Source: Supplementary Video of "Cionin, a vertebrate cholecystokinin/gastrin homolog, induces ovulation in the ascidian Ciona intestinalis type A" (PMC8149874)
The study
The authors isolate ovarian follicles from adult Ciona (synonym Ciona robusta), incubate them in vitro with the peptide cionin, a homolog of vertebrate cholecystokinin/gastrin, and test what it does to oocyte maturation (scored as germinal vesicle breakdown) and ovulation (scored as rupture of the outer follicular cell layer).

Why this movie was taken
It accompanies the follicle incubation assay. Two panels, labelled in the frames: left, cionin; right, nonsulfated cionin, a negative control that does not activate cionin receptors. In the assay, both peptides are used at 5 µM, on stage II pre-ovulatory follicles about 170–180 µm in diameter, in artificial sea water, scored after 24 h. No fluorescent marker or stain is mentioned; the imaging method, frame interval and total filmed time are not stated, and there is no printed clock or scale bar in the frames shown.

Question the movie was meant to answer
Do follicles change in appearance during incubation with each peptide, how, and does this differ between the two panels?

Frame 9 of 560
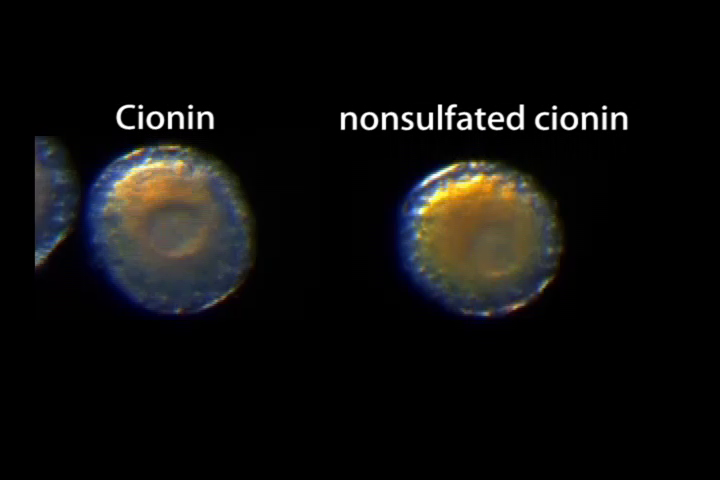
Each follicle holds one oocyte, and both oocytes are still immature, paused in meiotic prophase I with the nucleus intact. That nucleus, the germinal vesicle, shows in each as a smooth, round, yolk-free area, sharp under cionin and fainter in the control, probably because of focus or overlying yolk. Granular, yolk-rich cytoplasm surrounds it.

From other work, the oocyte is enclosed by test cells, an acellular vitelline coat, inner follicular cells and a thin outer follicular layer. Here these wrappings merge into a bumpy, refractile rim. It is continuous around both follicles, with no gap or emerging oocyte, so neither has ovulated.

In Ciona follicles driven by the vasopressin-family peptide, maturation-promoting factor (Cdk1–cyclin B) is needed to dissolve the nuclear envelope, and a matrix metalloproteinase digests collagen in the outer layer so that it ruptures (PMC6786877). Those are two branches, so a peptide might drive one without the other, although in that study a spontaneously ovulating follicle broke down its nucleus first. Cionin acts through G-protein-coupled receptors of the cholecystokinin type that need its sulfated tyrosines; the nonsulfated form therefore controls for simply adding peptide.

The experiment asks whether receptor activation makes the germinal vesicle disappear, the outer layer rupture, or both. The two follicles begin comparably: nucleus present, envelope closed.

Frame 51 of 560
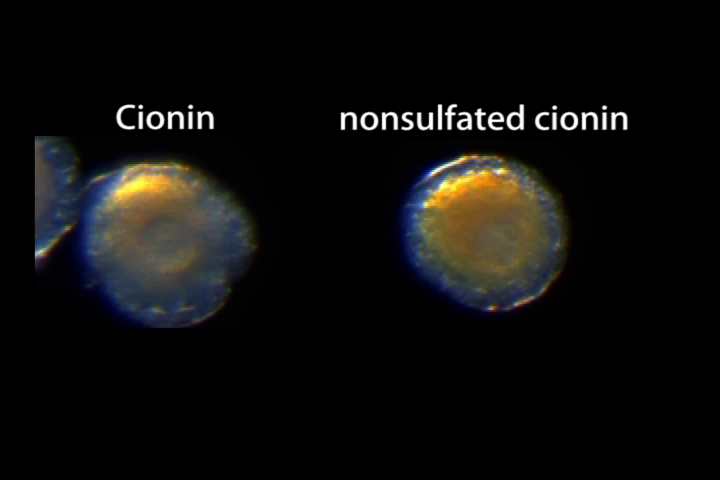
Under cionin, the follicle's outer wrapping is being remodelled while the oocyte still has its nucleus. The smooth envelope first bulges on one flank, then a notch deepens beside the bulge, leaving a lobed outline. On the side facing the neighbouring follicle, a thin sheet or strand now stands away from the follicle body, probably outer follicular layer lifting off. This fits local loosening of the layer, perhaps by matrix proteolysis, with uneven tension shaping the rest. Contraction alone, or an opening already made out of view, could look similar; no oocyte has emerged, so I would not call this ovulation.

The germinal vesicle's border has become fainter but is still traceable. That may be early nuclear change, or just the follicle tilting or leaving focus, so breakdown is not shown.

The nonsulfated-cionin follicle stays round, with a closed rim and a faint nucleus, so incubation alone has not deformed it so far.

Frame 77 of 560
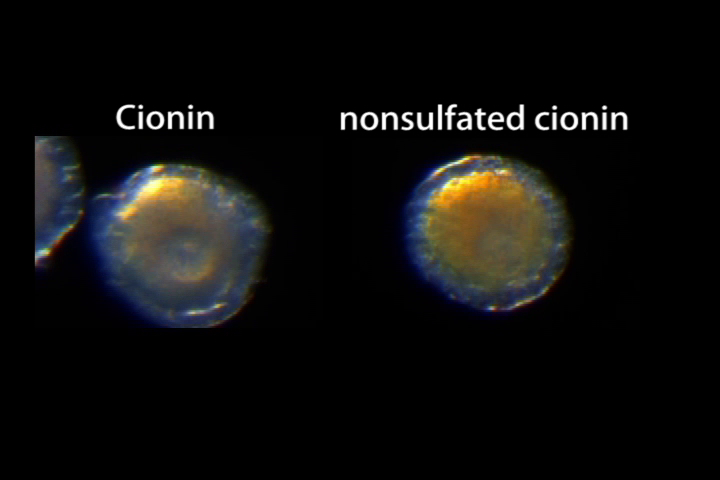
Under cionin, the follicle's wrappings keep changing shape without yet releasing the oocyte, and they now look separated into two sheets at one pole. Beneath the rim farthest from the neighbouring follicle, a second bright contour sharpens and runs parallel to the edge, probably inner follicular cells or vitelline coat standing off from the outer layer. Loosening of the outer layer would do this, though a change in the optical section could reveal a gap already there. The notch on the flank fills in and the outline becomes broader there, so the indentation was not a lasting tear and probably reflected shifting tension.

The thin arch first reaches across to the neighbouring follicle, then shortens to a small spur as the follicle shifts away. A connecting strand giving way, or rotation carrying the arch out of focus, would each explain this. Beside the spur, the yolky oocyte's edge becomes straighter, perhaps because the wrappings press on it unevenly.

A rounded nuclear area is still visible, with its lower border distinct again, so the earlier fading was probably tilt or focus and breakdown is not shown. Its apparently smaller outline could also reflect rotation.

The nonsulfated-cionin follicle remains round and closed, with its faint nucleus, so this activity has not appeared in the control.

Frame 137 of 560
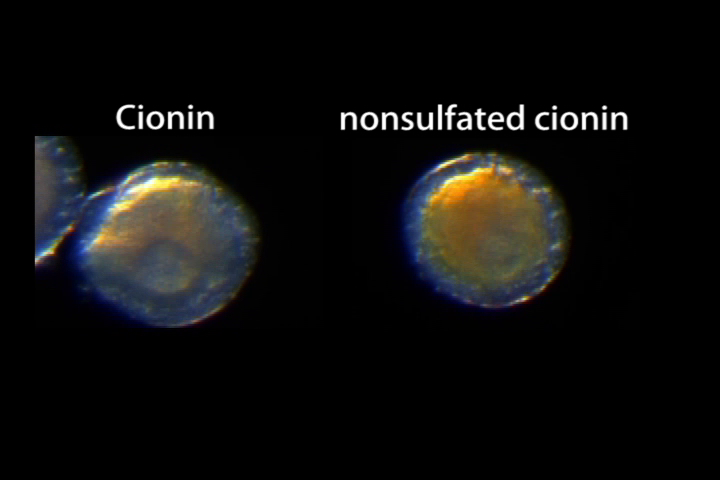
Under cionin, the oocyte and its wrappings are moving relative to each other on the side facing the neighbouring follicle, but nothing has been released. There the yolky oocyte's flank straightens further and draws out into a blunt corner lying close to the follicle's edge, while the opposite side rounds up. Uneven tension in the wrappings, or the oocyte being pressed toward a weaker region, could explain this; rotation may contribute.

The thin strand again spans toward the neighbour, so its shortening was not a lasting break. It could be lifted outer follicular layer or a tether between the follicles, and I cannot show a rupture in it.

The germinal vesicle remains round and clearly bordered, and looks larger than before, so its earlier shrinkage was probably a matter of view. The oocyte is therefore still in prophase I, with the wrappings changing before any visible nuclear breakdown.

The nonsulfated-cionin follicle stays round and closed; its nucleus is slightly clearer, probably through focus or a small turn.

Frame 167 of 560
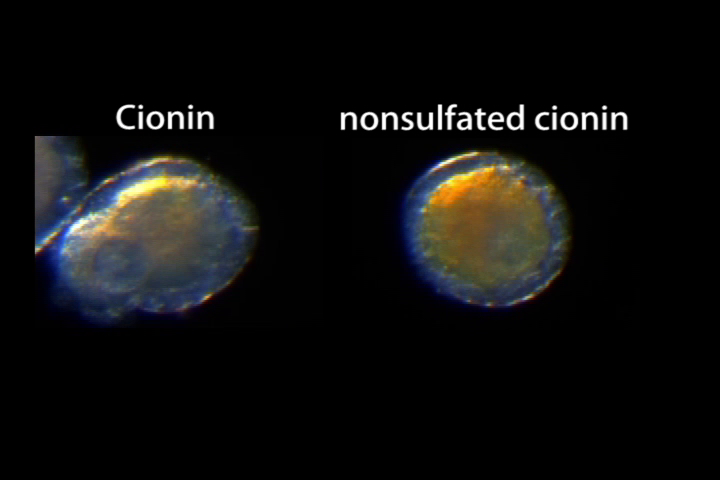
Under cionin, the outer follicular layer has opened at one place and the oocyte is squeezing out through the opening, so ovulation has begun. The blunt corner on the side facing the neighbouring follicle grows into a broad lobe, most rapidly late in the interval. On the far flank the bright outer rim stops at a notch; beyond it the lobe carries rounded, translucent bumps instead of a smooth rim. These are probably inner follicular cells already uncovered, and the notch is probably one lip of the opening. Yolky cytoplasm passing through it forms the waist between lobe and follicle body. Contraction of the remaining layer, after local proteolysis, could drive this; neither is shown directly, and the moment of tearing is not caught.

The strand now runs continuously into this follicle's outer rim, favouring lifted outer layer over a mere tether.

The germinal vesicle moves into the lobe, still round and bordered. Extrusion is therefore starting before visible nuclear breakdown, consistent with the two steps being separable.

The nonsulfated-cionin follicle remains round and closed, its nucleus varying only in clarity.

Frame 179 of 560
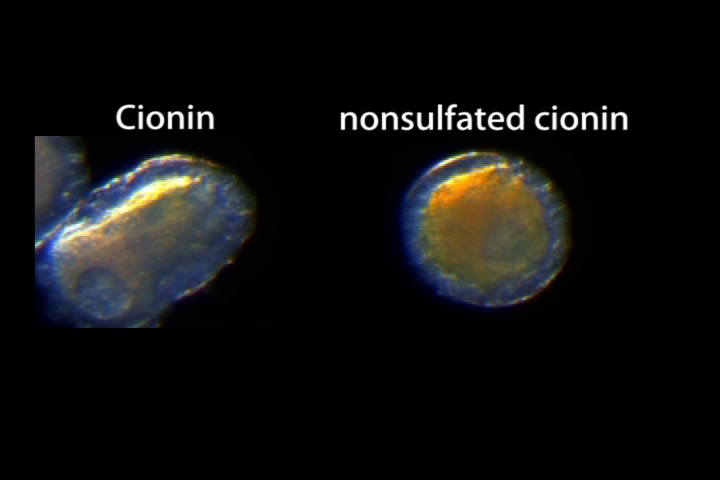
Under cionin, the oocyte is being pushed steadily out of its outer follicular layer, strengthening the case for ovulation in progress. Yolky cytoplasm keeps flowing into the lobe, and the oocyte lengthens from a rounded body into an oblong one. The waist on the side facing the neighbour smooths out, while on the opposite flank the notch deepens beside a bright lip, probably the rim of the opening. The layer left behind narrows, and its formerly smooth strip near the neighbour becomes crumpled and beaded. A torn layer losing tension and retracting would do this; active contraction could contribute, and the force itself is not visible.

The germinal vesicle travels toward the leading end, still bordered, with a more mottled interior that may reflect focus. Its envelope survives the squeeze, so nuclear breakdown is not a prerequisite for extrusion in this follicle. The lobe's tip nears the panel edge, so full release cannot be judged.

The nonsulfated-cionin follicle remains round, closed and nucleated.

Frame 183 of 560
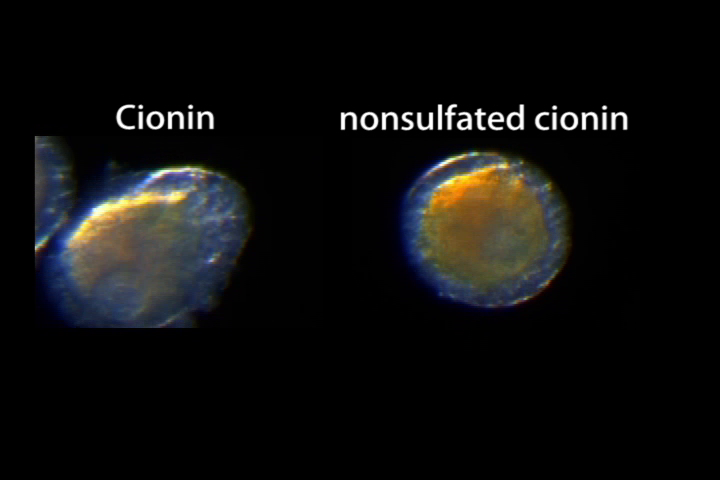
Under cionin, the opening in the outer follicular layer widens as the layer's last continuous strip, on the side facing the neighbouring follicle, gives way. The crumpled strip that ran toward the neighbour is broken in the next picture, leaving a free end on the flank and a few fragments in the gap. The remaining layer then draws back toward the trailing end as a loose cap, with a faint frayed shred beside it. A sheet weakened by proteolysis and torn under tension would retract like this; active contraction may add to it. Only two new pictures span the event and the time between them is unknown, so its true speed, and therefore elastic recoil, cannot be judged.

Freed of that restraint, the oocyte's flattened flank rounds out and its oblong body shortens, so the strip was probably what compressed it. The follicle and its neighbour also separate, as if a tether were lost. Trailing cytoplasm remains under the cap, so release looks incomplete.

The germinal vesicle fades but keeps a partial outline, probably through rotation or defocus rather than breakdown. The nonsulfated-cionin follicle stays intact.

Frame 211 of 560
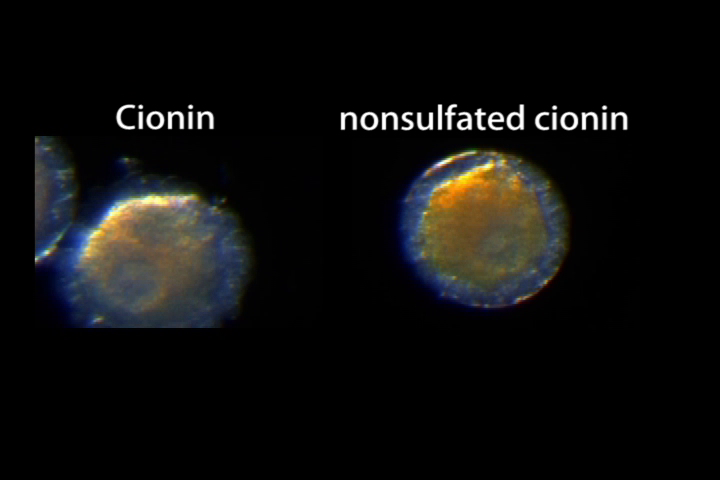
Under cionin, the oocyte slips free of the last cap of outer follicular layer, so ovulation now looks essentially complete. The bright, smooth cap over the trailing end disappears abruptly at the start of the interval. The compressed oocyte then rounds up almost at once and changes little afterwards, as expected when an elastic cell loses an external constraint. The shed layer itself is not seen, only small shreds nearby, so it may have recoiled out of view.

Where the smooth rim had been, the surface now carries a loose, scalloped fringe, probably inner follicular cells that remain on the vitelline coat and can spread outward once uncovered. In other work, ovulated Ciona eggs keep these cells.

The germinal vesicle is round and bordered again, supporting the view that its fading was optical. This oocyte has therefore left its outer layer before nuclear breakdown.

The nonsulfated-cionin follicle keeps its smooth, closed rim and its nucleus.

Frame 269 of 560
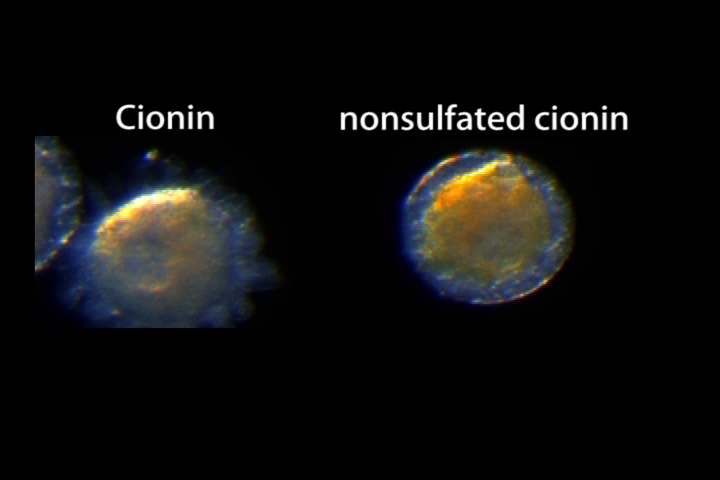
Under cionin, the ovulated egg is unfolding its remaining coat of inner follicular cells. The low scalloped fringe lengthens gradually into separate, petal-like projections, most clearly on the side away from the neighbouring follicle. This strengthens the case that the outer layer had been holding these cells flat; their adhesion or shape may also be changing, which the frames cannot separate. In other work, the follicle cells of spawned Ciona eggs radiate from the vitelline coat in this way. The oocyte itself does not settle into a sphere: its upper face looks rounder partway through, then is flat again and ends in a corner. Some deformation therefore outlasts release, or the egg is turning different faces into profile.

The germinal vesicle stays clearly bordered for most of the interval. Its interior then turns mottled, and by the end its outline is patchy, with only the lower margin distinct. This could be the start of breakdown, but the oocyte is also shifting and earlier fading reversed, so it needs to persist.

The nonsulfated-cionin follicle keeps its closed, smooth rim and shows no such unfolding; its nucleus also dims somewhat, a reminder that clarity alone is weak evidence.

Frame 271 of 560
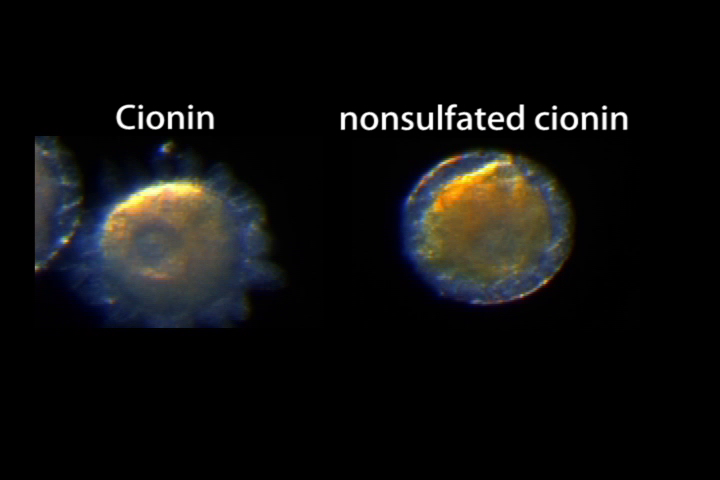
Under cionin, the ovulated oocyte still has a germinal vesicle, so the patchy nuclear outline that I raised as a possible start of breakdown was probably optical. A round, dark-bordered nuclear area with a paler centre reappears in the one new picture of this interval. A dissolving envelope would not re-form like this. The whole egg shifts at the same step and its angular flank looks rounder, so a rotation or refocus is the likeliest cause, rather than sudden relaxation. The nuclear area may be smaller than before, with the bright arc now lying just outside its border. Early shrinkage is possible, but a different optical section would look the same.

The inner follicular cells now stand out as separate, blunt petals around more of the egg, supporting the unfolded coat, although this sudden gain in clarity is not new growth.

The nonsulfated-cionin follicle is unchanged, its outer layer still closed.

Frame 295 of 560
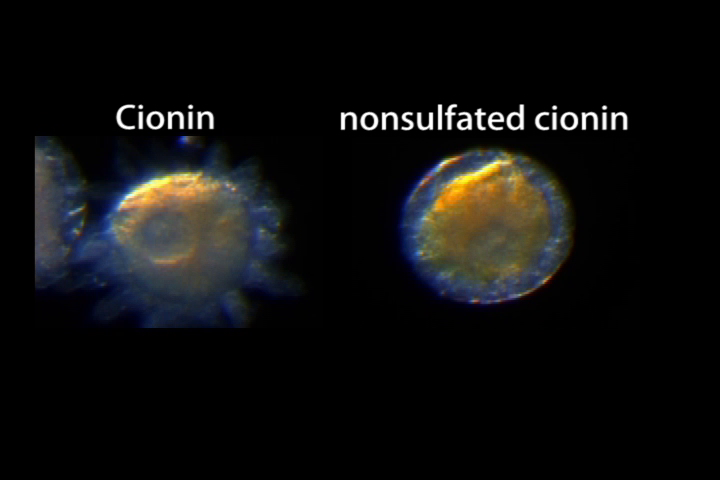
Under cionin, the ovulated oocyte remains arrested with its germinal vesicle intact while its inner follicular cells continue to splay outward. The nuclear area first looks broad and soft-edged, then by the end is clearly round again, with the bright arc now hugging its lower border. The smaller outline I noted last time was therefore probably a different optical section, and early nuclear shrinkage is not supported. Ovulation still precedes any visible breakdown in this oocyte.

The follicular cells now form longer, more pointed petals with clearer gaps between them, consistent with gradual unfolding after loss of the outer layer, although the egg's slow drift and turning account for some of the gain.

The neighbouring follicle may be starting to ovulate as well. Low on its visible side the smooth, bright edge no longer continues to the end; translucent bumps and yolk extend beyond it, much as the first follicle's lobe began. Its outer layer may have opened there, but much of it is out of view and the first egg's petals overlap the spot.

The nonsulfated-cionin follicle stays closed and nucleated.

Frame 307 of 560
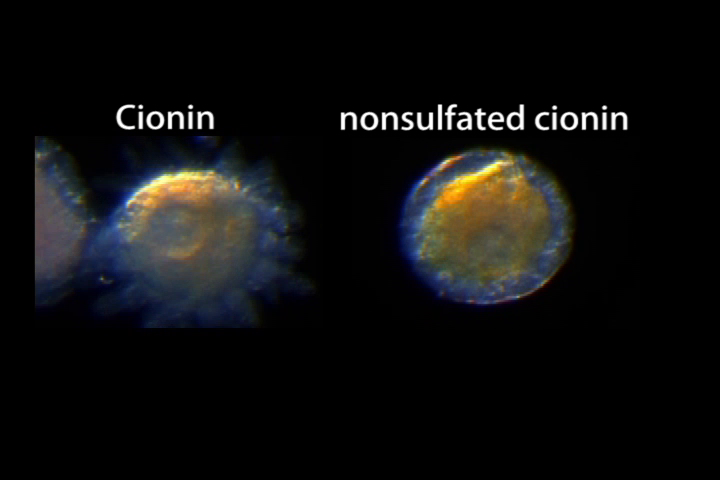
Under cionin, the neighbouring follicle is probably ovulating too, which would make ovulation a repeatable response rather than a peculiarity of one follicle. The smooth, bright edge persists on its upper flank but now ends abruptly, and another short piece lies low on the follicle. Between these two ends its yolky oocyte swells out toward the first egg with no bright rim over it. They look like the two lips of an opening with the oocyte pushing through, the arrangement seen in the first follicle as it extruded. Most of this follicle is out of view, however, so rolling could contribute and the tear itself is not seen.

The already ovulated oocyte is displaced slightly away, perhaps nudged through the intermeshed follicular cells, and its petals stay extended. Its germinal vesicle remains rounded; a bright spot inside, possibly the nucleolus, comes and goes with focus, so breakdown is still not evident.

The nonsulfated-cionin follicle remains closed and nucleated.

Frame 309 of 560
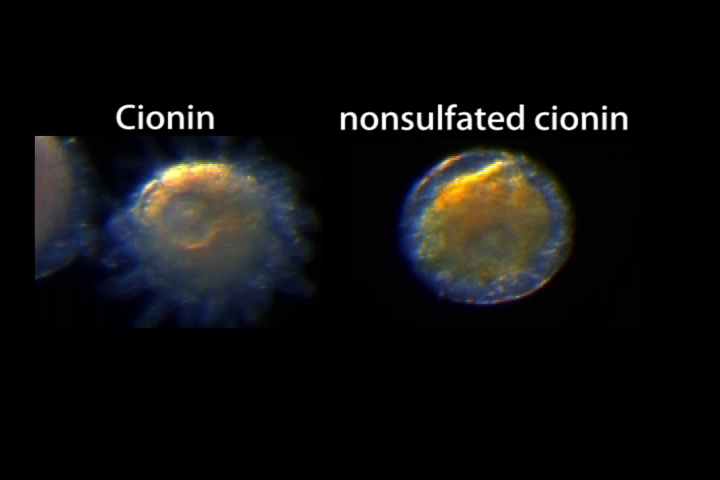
Under cionin, the ovulated oocyte is still in prophase I, and this view shows its nucleus well: the germinal vesicle is round and bordered, with a bright central spot that is probably the nucleolus. A nucleolus would normally disperse by breakdown, so maturation has not visibly followed ovulation here.

The neighbouring follicle jumps much farther than the egg in this single new picture, while the nonsulfated-cionin follicle does not move, so something has shifted the two bodies within the cionin dish. A restraining layer giving way in the neighbour would do it; the first oocyte also moved when its last strip broke. Drift or handling could too. The neighbour now shows a smooth, thin bright edge only on its lower side, like the cap that briefly stayed on the first egg's trailing end, although a turn could simply show rim that was hidden before.

On the first egg's flank facing the neighbour, a thin bright line now stands off the yolk across a narrow gap, probably the vitelline coat over the perivitelline space, although a turn of the egg may have revealed it.

The nonsulfated-cionin follicle stays closed, its germinal vesicle slightly clearer.

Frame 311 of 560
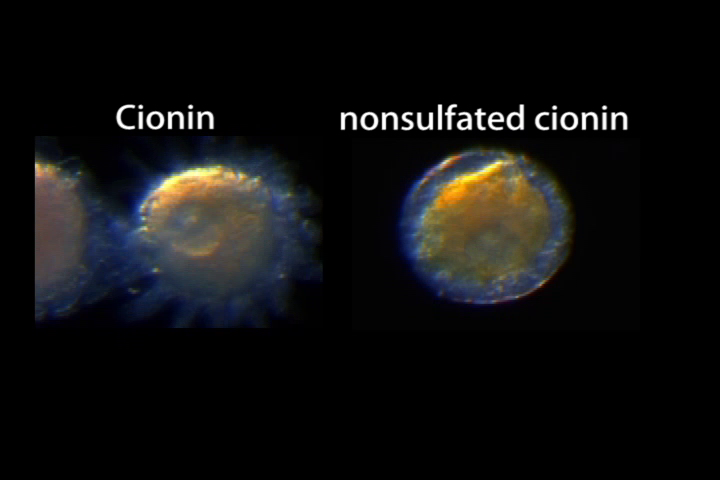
Under cionin, the neighbouring follicle has probably shed the rest of its outer layer, which would make a second ovulation. The smooth, thin edge along its lower side is gone from most of it in the next picture. In its place, rounded translucent cells and a broad, ragged fringe, probably inner follicular cells, surround the yolk and fill the gap to the first egg, and the yolky body swings back into view. Lobe, brief cap, then uncovered follicular cells is the order the first follicle followed. Rolling remains possible and no torn edge is seen, because only one new picture covers the change.

The first egg also turns slightly. Its thin bright line now looks beaded and closer to the yolk, making a vitelline coat harder to identify. The germinal vesicle keeps its probable nucleolus and lower border; its blurred upper side is not evidence of breakdown.

The nonsulfated-cionin follicle remains closed and nucleated.

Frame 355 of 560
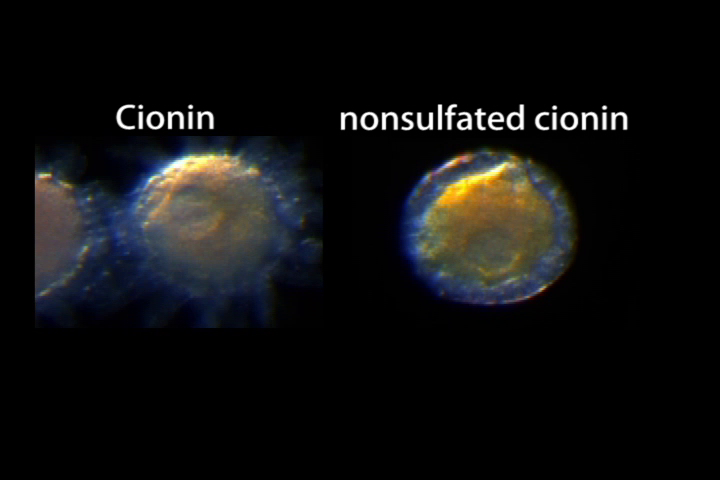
Under cionin, the ovulated oocyte stays in prophase I while its yolky surface seems to draw away from its coat on the flank facing the neighbour. A bright oblique boundary appears there early, sharpens, then persists, separating the yolk around the nucleus from a beaded outer strip. This is probably a widening perivitelline space, with test cells or follicular cell bases forming the beads. The egg is also turning, so an existing flattened or folded surface could simply have come into view. The germinal vesicle keeps a rounded outline; its probable nucleolus is seen intermittently and the interior ends mottled, which is not yet breakdown.

The neighbour settles into the same appearance as the ovulated egg. A beaded arc now lines its yolk, with rounded, translucent cells and fringe lying outside it and no smooth outer line beyond. The arc is probably vitelline coat with follicular cell bases rather than outer layer, and its persistence across the interval supports a second ovulation.

The nonsulfated-cionin follicle remains closed, and its germinal vesicle becomes sharply bordered, so its earlier faintness was optical.

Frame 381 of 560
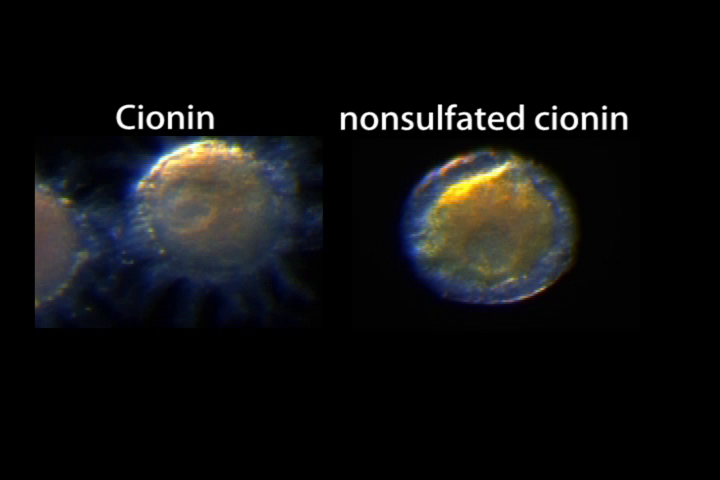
Under cionin, the ovulated oocyte keeps its germinal vesicle, although its appearance varies as the egg turns. The clear area is broad and oval at first, then carries yolk-like material or a bright spot across its upper part, and ends as a dark, flattened oval. A larger, rounded outline can still be followed around that oval, with its lower border bright, so overlying yolk or a changed optical section explains this better than a buckling envelope. Breakdown is not shown.

The oblique boundary on the flank facing the neighbour breaks up and merges with the yolk, so my widening perivitelline space was probably a surface fold or facet that has relaxed or turned away. A row of evenly spaced beads now follows that flank, probably follicular cell bases on the vitelline coat, and a similar beaded row with radiating cells persists on the neighbour. The petals radiate clearly, and the egg and neighbour drift apart.

The nonsulfated-cionin follicle keeps its closed rim; its nucleus only dims slightly toward the end.

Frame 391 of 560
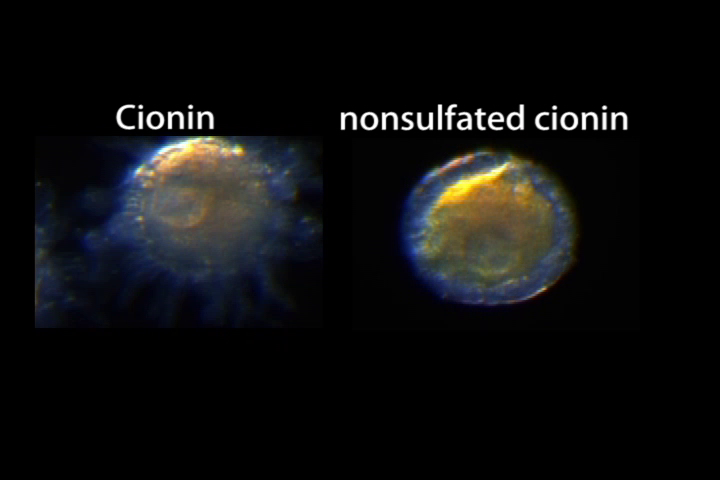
Under cionin, the ovulated oocyte still holds an intact germinal vesicle. The clear area first looks crescent-like, with yolk-like texture across it, then blurs, and finally returns as a full circle with a continuous bright border. A collapsing envelope would not regain that outline, so this oocyte remains visibly in prophase I well after leaving its outer layer.

The neighbour drifts away in steps until most of its yolky body has left view, and no strand holds the two together, so any contact through their fringes was loose. Until it goes it keeps a beaded row with rounded cells outside it and no smooth outer line, as the ovulated egg does, so it has probably ovulated too. With it gone, the first egg's inner follicular cells on that flank show as broad, translucent lobes rising from the beaded row, which supports reading those beads as cell bases on the vitelline coat.

The nonsulfated-cionin follicle remains enclosed, although its rim now comes to a slight point on one flank, too small to interpret; its nucleus sharpens, then dims at the end, probably with focus.

